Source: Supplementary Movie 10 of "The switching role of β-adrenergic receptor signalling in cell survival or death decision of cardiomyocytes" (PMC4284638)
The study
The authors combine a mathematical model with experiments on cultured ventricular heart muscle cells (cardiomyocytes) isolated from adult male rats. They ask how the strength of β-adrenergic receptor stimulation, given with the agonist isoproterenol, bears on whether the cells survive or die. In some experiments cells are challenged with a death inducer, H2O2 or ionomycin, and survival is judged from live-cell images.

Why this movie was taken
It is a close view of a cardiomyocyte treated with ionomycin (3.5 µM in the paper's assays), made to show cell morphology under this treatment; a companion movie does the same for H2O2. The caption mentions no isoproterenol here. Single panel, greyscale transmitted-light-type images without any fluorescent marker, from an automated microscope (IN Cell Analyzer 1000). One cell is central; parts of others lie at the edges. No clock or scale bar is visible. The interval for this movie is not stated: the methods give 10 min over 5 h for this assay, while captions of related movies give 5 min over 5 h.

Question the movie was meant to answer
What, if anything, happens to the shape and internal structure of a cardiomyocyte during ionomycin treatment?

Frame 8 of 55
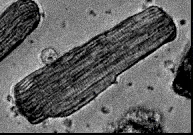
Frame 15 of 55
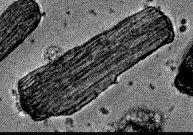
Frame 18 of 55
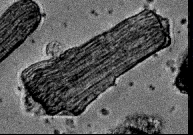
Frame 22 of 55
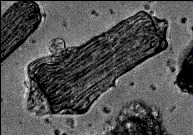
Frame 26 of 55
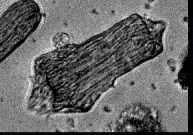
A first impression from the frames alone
The first detachments occur at diagonally opposite corners, as if each bundle lets go at only one end. Seen: in frames 17-19 the core pulls back mainly along the lower side of the flared end and the upper side of the narrower end. The other two corners stay close to the boundary for several more frames. Inference: a bundle under tension that loses one end is unloaded, so its other end is spared. Upper bundles would have released at one end and lower bundles at the other, giving the core a shear. This could explain the skewed final shape without any regional difference in Ca²⁺. One cell cannot exclude chance.

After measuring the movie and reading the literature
One muscle cell shortens from both ends
In the one heart muscle cell measured, treated with ionomycin, the contractile core pulls in from both ends in all six rows tracked, so the diagonal look does not come from bundles letting go at only one end.

Three tests that the first reader's idea needs could not be made: counting diagonal against same-side release in many cells, cutting a bundle, and imaging adhesion or calcium. Everything measured here comes from one cell.

The idea was that each bundle lets go at one end, is unloaded, and so is spared at its other end, leaving first gaps at diagonal corners. The pictures do suggest it: from frames 16-17 a pale flap opens at the lower side of the flared end and a smaller one at the upper right of the image. After drift correction and rotation to the cell axis, half of this holds. At the flared end the lower core leads, 15.8 px against 8.4 at frame 18, and the lead has gone by frame 25.

The narrow end has no matching upper lead in frames 16-22. Patches just behind the front moved 4-5 px in upper rows and 5-7 px in lower rows by frame 18, and its gap lies near the midline. The corner said to be spared shows a fine double contour around frames 13-16. Some measurements went the other way: the first front trace put the upper side ahead at frames 16, 17, 23 and 24, and varying its settings gave a median upper lead of 1.5-1.9 px at frames 23-25 with a wide spread. The patches do not show it. Injected shifts of 4 px were recovered as 1.9-4.0 px in frames 15-20, so a clear early lead should have been seen.

The mechanism fails its row test. In six of six rows both ends moved inward, with less motion near the middle, and rows that retracted more at the left did not clearly retract less at the right. No lasting shear is seen by frames 22-26. What differs most is the outer edge: it travels with the core at the upper left and stays nearly fixed near the left midline. That the fixed parts adhere to the dish is inference.

Other movies do not help. Of five s7 cells inspected, none was clearly diagonal, one had horns on the same side or near the midline, and four were one-ended or unscorable. Three crops in s8 and s9 were unscorable, and the control was viewed but not scored. A weak tendency is not excluded.

The source paper's text, Figure 4 and Supplementary Figs 3-4 report survival and sarcomere disruption, not this order. Hypercontracture with a calcium ionophore is known (PMC5487341). What is left is a brief one-sided lead at one end of one cell, cause unknown.

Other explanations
1. One-end release spares the other end (first reader). Needs the upper rows held at the left and the lower rows held at the right, negative pairing and a sheared core. Instead upper-left fronts moved 8.4 px by f18 and 14.4 by f20; lower-right patches moved 5-7 px by f18 and 7-9 by f20; no clear negative pairing. For it: the transient left lead, the first trace at f16-17 and f23-24, and slightly negative patch rho at f18-19 (-0.15, -0.11; p above 0.5). About 0.05.
2. Local difference in edge attachment or shape at the flared end causes the brief lower lead there. Compatible with the best explanation; fits its fading by f25. Attachment was not imaged. About 0.65 as the cause of the left asymmetry.
3. Regional difference in calcium or activation at the left end. Not excluded without a reporter. About 0.25 for the left asymmetry.
4. Drift or registration. Cannot make 10-20 px gaps with about 2 px residual drift.
5. Rigid rotation of the core. Does not explain convergence from both ends. About 0.03.

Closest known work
Nearest opened: PMC5487341 (passages read), calcium ionophores on isolated adult rodent cardiomyocytes; reports hypercontracture with ETH129. Same: ionophore-type treatment and contracted cells. Differs: no row-by-row or end-by-end tracking in the passages read.
PMC12325465 (passages read): review; sarcolemma damage from high forces of hypercontracted cells. Nothing on diagonal release in those passages.
PMC4284638 (source, passages read): same cell; sarcomere disruption only.
PMC13705572 (abstract only): hypercontracture then membrane disruption in rat cardiomyocytes given phospholipase A2.
PMC4482443 (abstract only): Drosophila talin loss and retracted myofibrils; other organism and cause.
Left as new: only the one-cell detail of a brief one-sided lead at the flared end. Four searches found no report of a diagonal rule.

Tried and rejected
Outline segmentation failed, most clearly at the right end, where debris and borders merged with the cell; tip position there is by eye. Left-end patch tracking had weak correlations (0.1-0.5) and was replaced by the dark front line. Row-by-row path-finding drifted onto inner lines in some rows and is not used for core conclusions; only its outer edge is cited. The right front trace proved sensitive to settings, so near-front patches and an injected-shift test were added. Template matching did not place the main cell in s7 or s8 (best 0.48). Not run: scoring of many cells, which the resolution and overlap did not allow, and any corner scoring in the control.

